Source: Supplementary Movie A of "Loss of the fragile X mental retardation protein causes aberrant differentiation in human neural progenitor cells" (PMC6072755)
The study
The authors knock out FMR1, the gene encoding FMRP, in a male human iPSC line (TIG114), turn wild-type and knockout iPSCs into neural progenitors, and differentiate these into neural spheroids. They compare the two genotypes and test what the protein kinase inhibitor LX7101 does.

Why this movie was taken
It is one of four movies (A to D) that go with the calcium imaging of neural spheroids. Progenitors were aggregated in 96-well plates and cultured without EGF and basic FGF, with the γ-secretase inhibitor DAPT. The green signal is taken to be a calcium indicator, used as a proxy for neuronal firing; the text does not name the indicator. One panel shows one spheroid. The caption and frames do not say whether it is wild-type, knockout or LX7101-treated; wild-type is only a guess from the file order. No clock or scale bar is visible, and the frame interval is not given.

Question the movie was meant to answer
Do cells in this spheroid show spontaneous calcium changes, and if so, in which cells and how often?

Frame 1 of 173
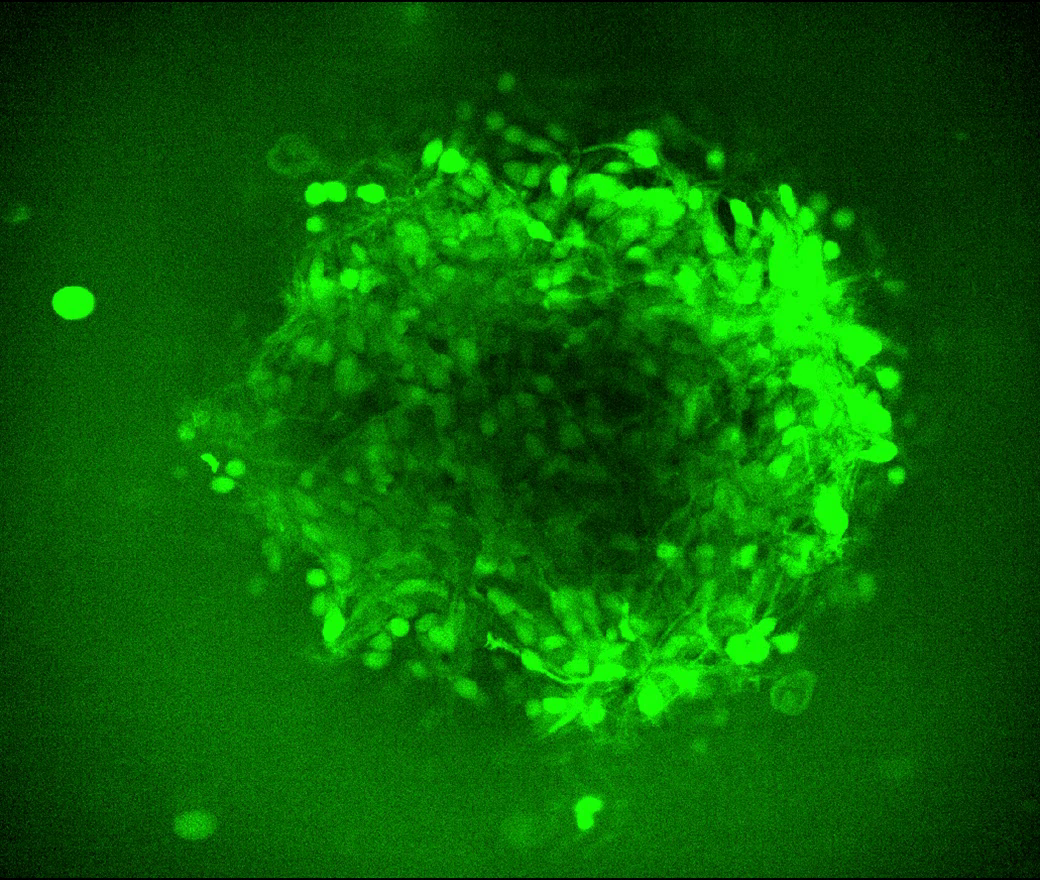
This neural spheroid is a ball of human iPSC-derived progenitors being pushed to become neurons: EGF and FGF withdrawal removes the drive to proliferate, and DAPT blocks the γ-secretase cleavage that activates Notch, which normally holds progenitors undifferentiated. In young neurons generally, depolarization opens voltage-gated calcium channels, and pumps then clear the calcium, giving a fast rise and slower decay; progenitors and glia can also produce slower transients by store release. FMRP, an RNA-binding protein, regulates translation of many synaptic and channel proteins, so its loss could alter this activity. The movie asks which cells fluctuate spontaneously, and how often.

Differentiation appears under way: among the packed round and spindle-shaped somata, some cells extend thin processes, including an elongated cell near the margin with a long process and a branched, possibly growth-cone-like tip. Indicator signal is strongest in clusters along the rim and weak in the core, where somata are still discernible. Poorer dye penetration and light loss in the core could explain this as well as real calcium differences. The brightest cells may be active, heavily loaded or dying with calcium overload; some are saturated, which would hide further rises. One frame gives only baseline, so firing cannot yet be judged.

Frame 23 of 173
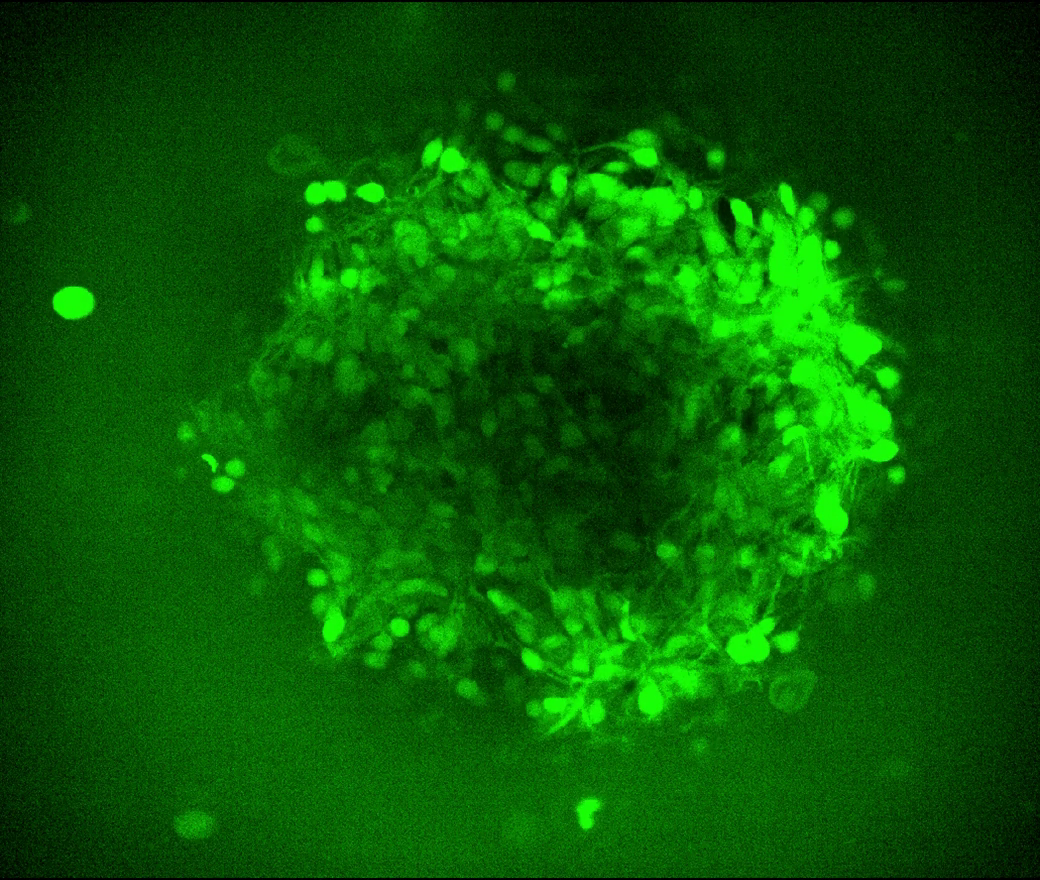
Individual cells now raise and clear calcium spontaneously, each at its own time, and whole somata take part as well as neurites. A rim soma beside a brighter spindle cell brightens sharply near frame 14, and two small somata at the inner edge of the opposite rim do so near frames 17 and 20. At the inner rim, a cell of a close pair lights together with its thin process near frame 10. Several transients jump within one or two images and fade over the next several, as expected when calcium enters or is released quickly and is pumped out more slowly.

The elongated marginal cell was probably caught in a transient at the start: its process and branched tip are bright at first and fade by about frame 13, leaving a faint outline in the same place, which argues for clearance rather than retraction. A straight process beside a curved rim cell brightens near frame 19 and stays visible.

The core is not silent: at least two dim cells there flash briefly, near frames 9 and 20. Most other cells only dim gradually, probably by bleaching, and no spheroid-wide event appears. Neither action potentials nor cell type is proven.

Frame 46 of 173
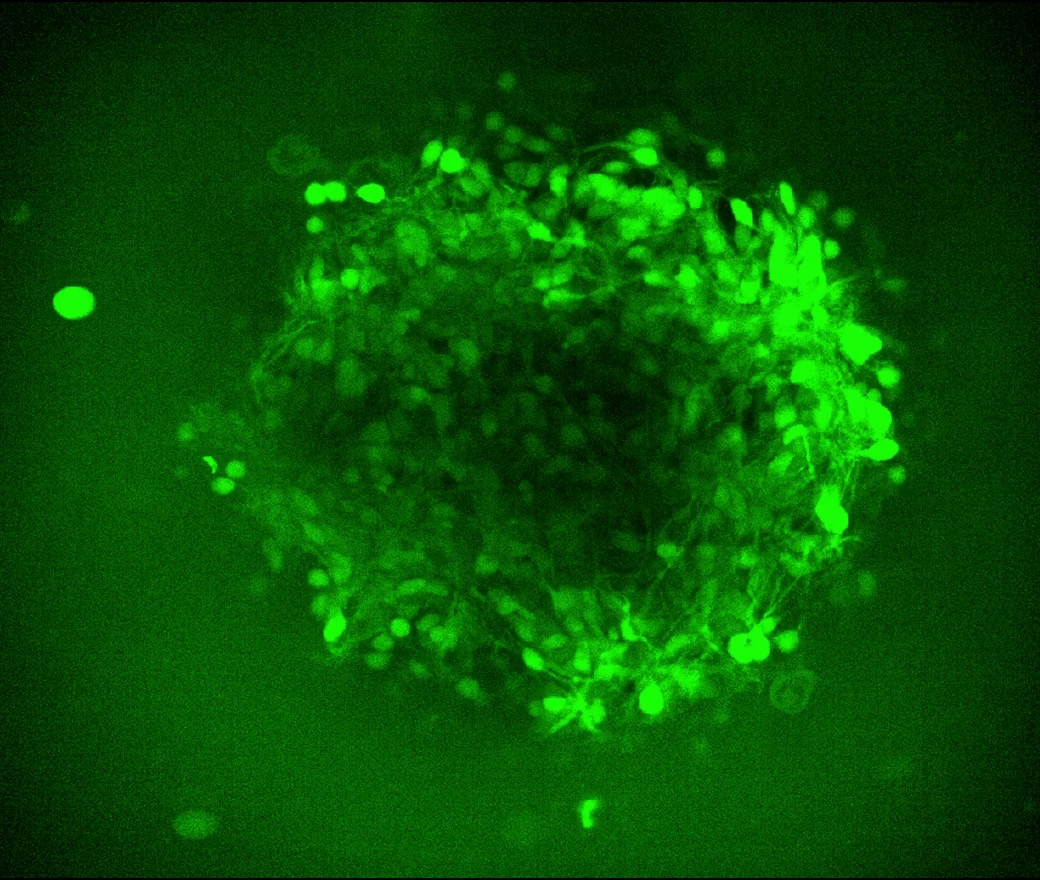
Spontaneous calcium signalling continues as separate, unsynchronised events in both somata and neurites. The clearest is a rim cell with a long process running along the rim: soma and process brighten together near frame 29 and again near 39, so the signal involves the whole cell and recurs. The soma beside the bright spindle cell also rises again near frame 26.

A thin process at the rim-core border lights up suddenly near frame 24 and fades over the next several frames. It lies close to a neurite noted before, though their identity is not certain. A straight neurite in the opposite rim brightens near frame 34, and from about frame 39 fine processes above a cluster of bright cells at the margin stand out. Neurites have a high surface-to-volume ratio, so entry through membrane channels can raise calcium there strongly, which helps make thin processes conspicuous.

The straight process beside the curved cell pulses near frames 37 and 45, so its signal is repeated calcium change on top of steady indicator filling. In the core, the two cells that flashed before do so again, near frames 29 and 43.

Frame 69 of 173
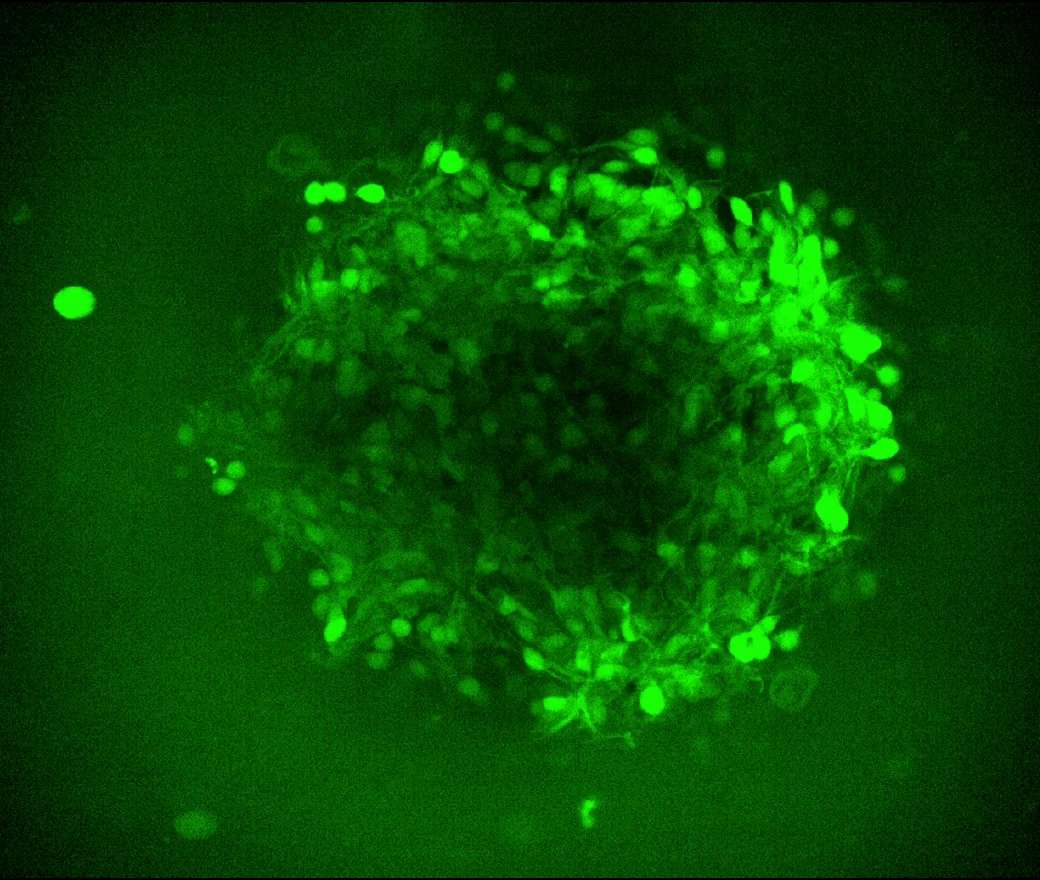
A large rim soma now gives a textbook calcium transient: it brightens by about half near frame 47, from one image to the next, loses half of that within some four frames and is back near baseline before frame 69, while its neighbours do not change. A fast rise and slower decay confined to one immobile cell fits rapid entry or release followed by pumping, and cannot be a focus shift.

Other cells act at their own times. The elongated marginal cell's process and branched tip light up again near frame 50 in the same place and shape, so their earlier fading was calcium clearance, not retraction. A cell of the pair at the inner rim brightens together with its process near frame 56, so that process can be assigned to it. The rim-core border neurite and the straight process beside the curved cell both brighten near frame 60, and the soma beside the spindle cell near 64.

Soma and neurite signals are thus often two parts of one whole-cell event. Core activity is sparse here, with one small soma rising at the very end, and no shared wave appears.

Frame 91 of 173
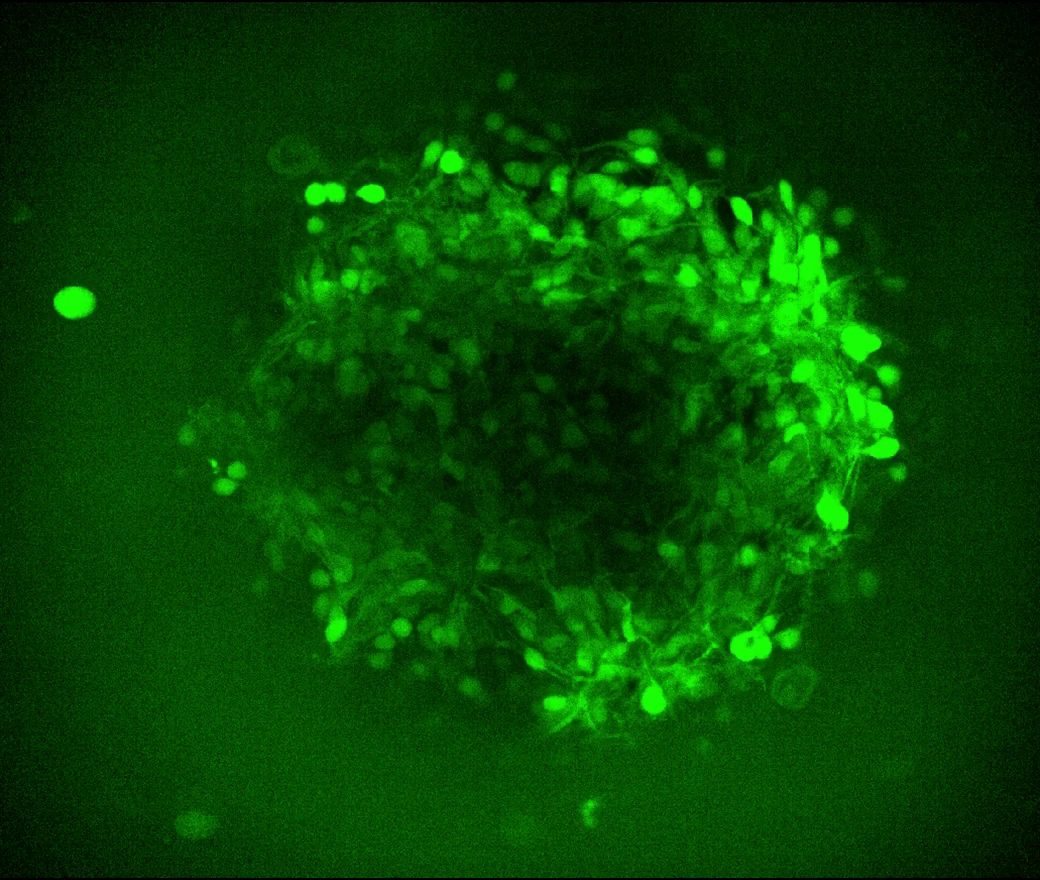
Whole cells keep firing off one by one, and several processes can now be traced to the somata that drive them. The process that crosses the rim near frame 90 belongs to the long-process cell seen before: its soma and process brighten in the same image, as expected if depolarization spreads through the whole cell. A nearby soma rises at the same moment, which could mean local coupling or coincidence. Just before, near frame 87, a pale soma at the outer margin brightens by more than half while the cell touching it stays unchanged, so contact alone does not spread the signal.

Earlier, the soma beside the spindle cell rises again near frame 79, the marginal cell's process and branched tip light a further time near 81, and the rim-core border neurite near 84, each fading over several frames. The straight process beside the curved cell brightens modestly near frame 88.

In the core, one small soma brightens clearly near frame 74 and a dim cell that has flashed before does so near 84. Their rises are small in absolute terms because the core signal is weak, but they are as abrupt as those in the rim.

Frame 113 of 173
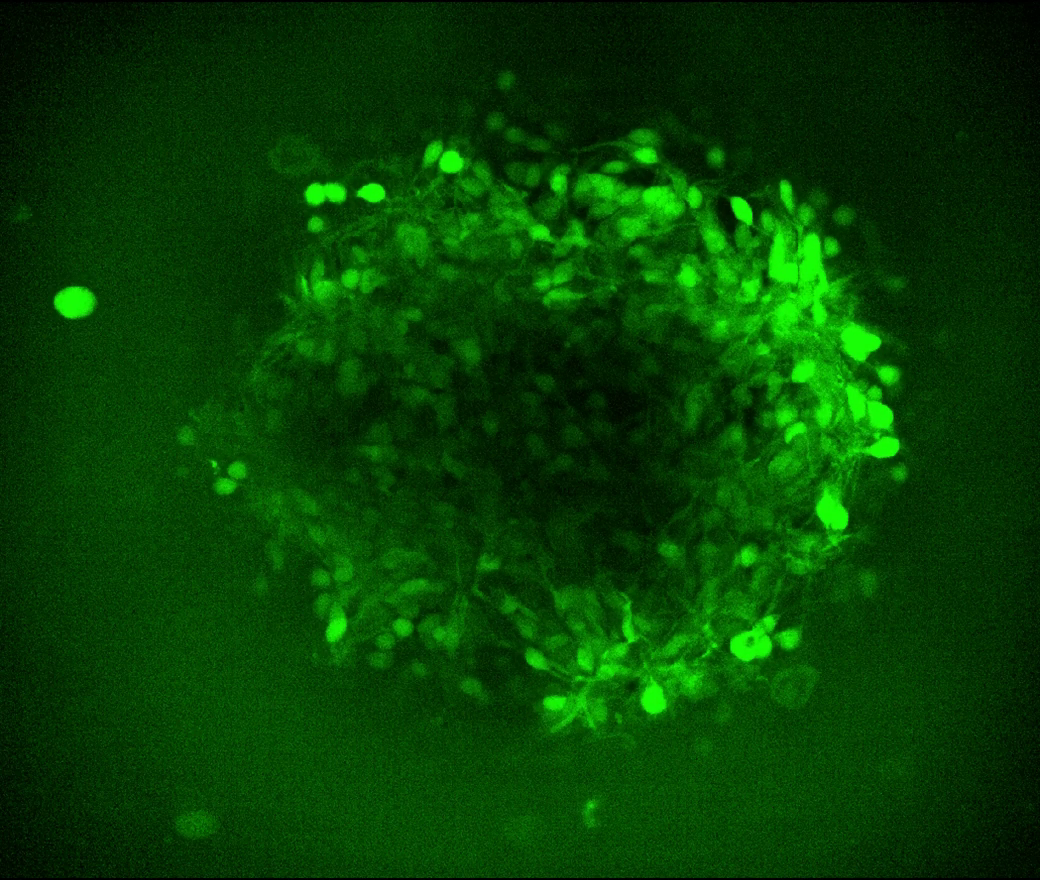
Cells that fired before fire again, which supports recurrent calcium signalling in individual cells rather than random focus shifts. The long-process cell's transient decays over the first ten or so frames, and then its soma and process brighten together once more near frame 110. The rim-core border neurite also lights again near frame 95 and is then lost.

Other somata become active for the first time or more strongly. A rim soma next to the long process steps up near frame 97, and near frame 110 a previously steady soma beside the straight process brightens by almost half within one image and decays over roughly the next ten. Abrupt onset with slower decay, while the surrounding cells hold position, fits calcium entry or release followed by clearance.

The straight process itself fades early and stays faint, so its brightness reflects recent calcium and not only indicator filling.

The core gives small brief rises at a few sites, near frames 97 to 107, weaker than those in the rim. Onsets remain scattered in time, so there is no sign of a synchronised network.

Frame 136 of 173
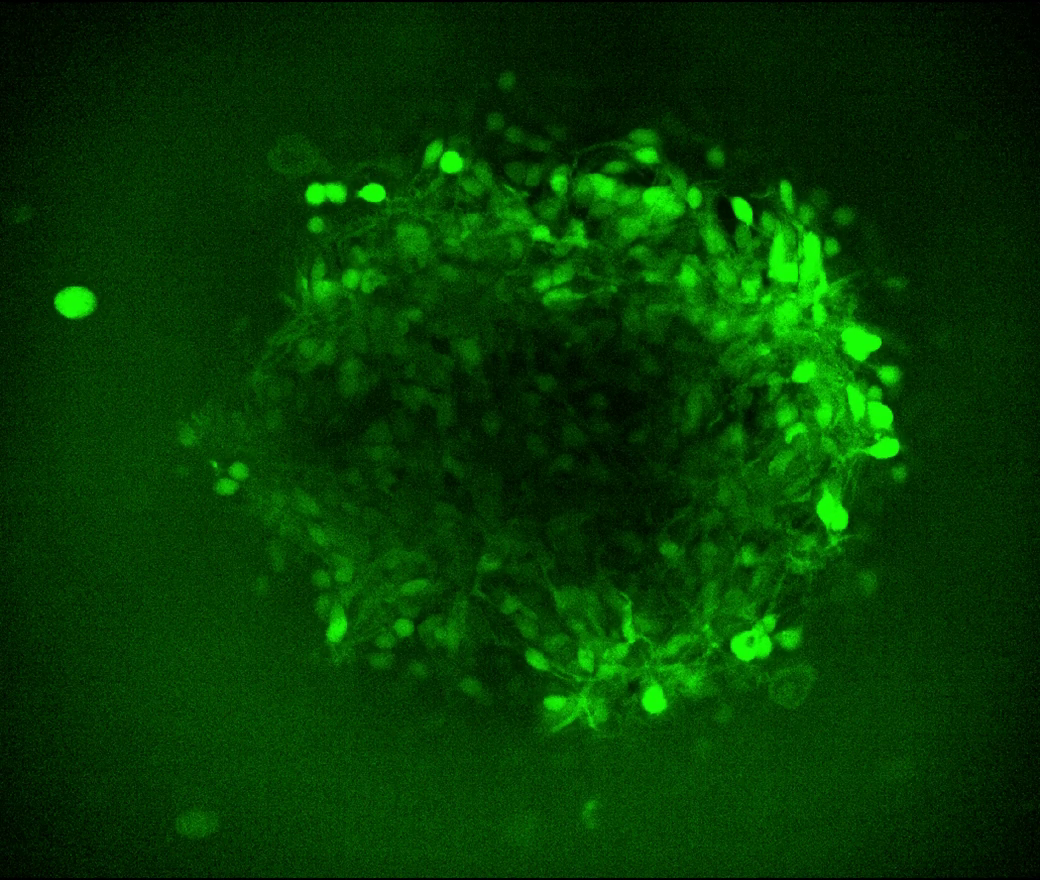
Two neighbouring rim cells now rise in the same image, near frame 114, while most cells around them stay unchanged; a shared input, electrical coupling or one process linking them could explain it. In developing cortex, early synchrony often depends on gap junctions [PMC4877528], but one joint event does not establish coupling here.

The clearest core event comes near frame 116: a round core soma brightens together with a thin straight process that extends from it deeper into the core, and both fade over the next several frames. This shows a process-bearing cell, probably a neuron, that is active inside the dim region.

The pale soma at the outer margin fires a second time near frame 120, again without its touching neighbour. The paired cell at the inner rim and its process brighten together near 126, the rim-core border neurite near 129 and another rim soma near 130.

Two cells behave more slowly. A rim soma beside a brighter neighbour becomes distinct near frame 120 and stays high, and a cell at the opposite flank rises over several frames and takes longer to decay. Repeated firing, slow clearance or store release could produce these. No shared wave appears.

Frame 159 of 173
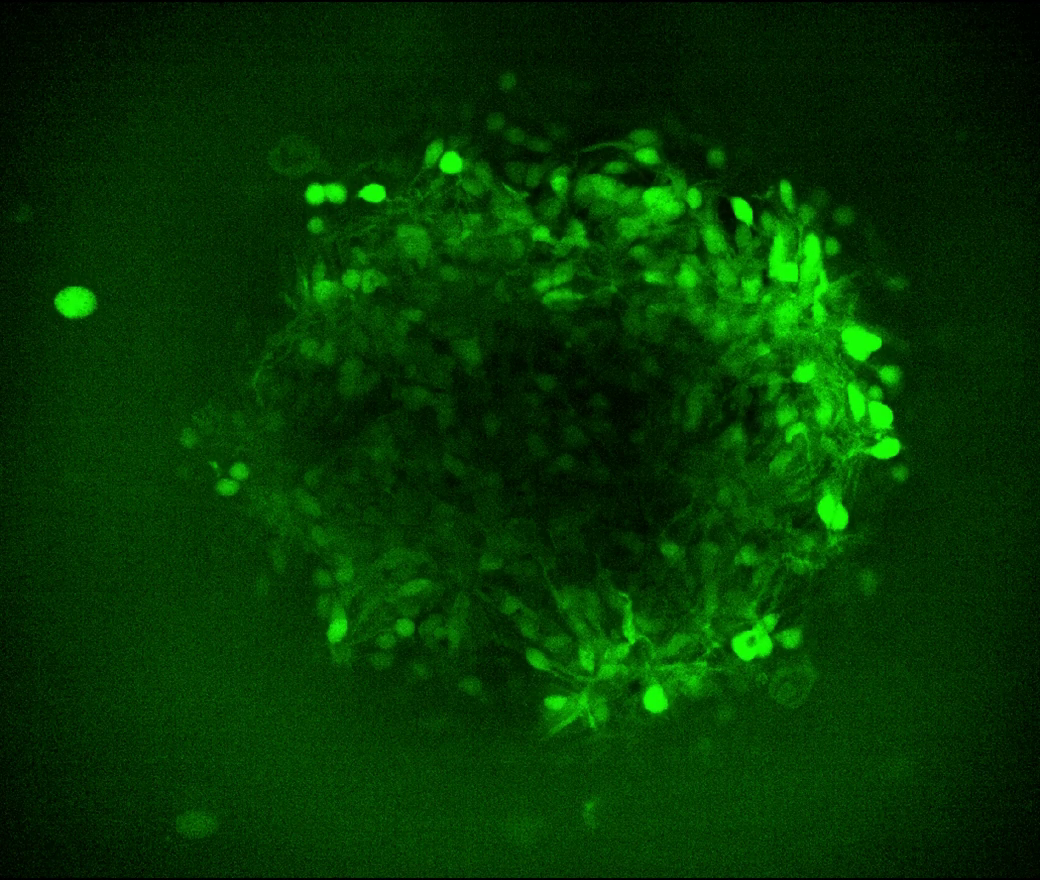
Fewer cells fire clearly in this stretch, but the same patterns recur. The core soma that lit with its process earlier brightens again near frame 144, and the long-process cell fires near frame 150, soma and process together. Two other rim somata, one of them beside the cell that rose with it before, brighten near frames 142 and 144.

Near frame 154 a soma that had been steady throughout rises by about half within one image and then decays, while the brighter cell touching it follows its own course. An abrupt start in one previously quiet cell means that a low count in a short window does not mark a cell as inactive.

The process beside the paired cells at the inner rim shows only a slight rise near frame 146, too small to count as a clear transient. The straight process beside the curved cell still pulses weakly.

Bleaching has lowered the signal by now, so the apparent fall in activity may be partly a loss of sensitivity. Onsets remain scattered across the spheroid, and anatomical contact within the dense neurite meshwork is probably still ahead of effective network coupling.

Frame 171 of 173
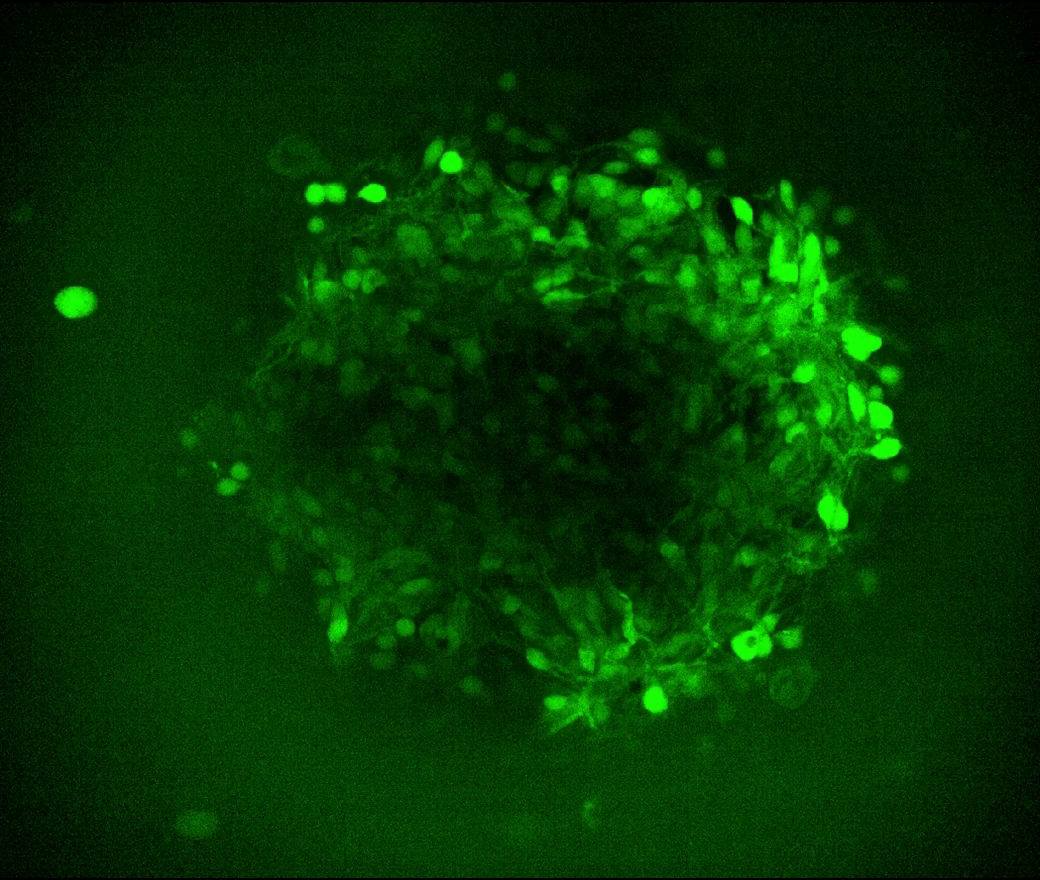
Rim and core cells are still firing separately as the recording nears its end, and several known cells return. The soma beside the spindle cell brightens near frame 160 after a long quiet spell. The two neighbouring rim cells that rose together earlier do so again near frame 163, in the same image, which makes a shared drive, coupling or a joining process more likely than chance for this pair. The core soma seen with a process fires once more near 164, and another rim soma near 167.

The paired cells at the inner rim are active too: both somata brighten in the last few frames, and the thin process of one rises with it, showing a small branch point. Its decay is cut off by the end of the recording.

No wave crosses the spheroid. The movie therefore supports spontaneous calcium transients in many cells, in whole somata and their processes, mostly in the rim but also in the core, and largely asynchronous. That fits young neurons before network synchrony, though progenitors and glia may contribute; action potentials, rates per second and any effect of FMRP loss cannot be judged from this spheroid alone.

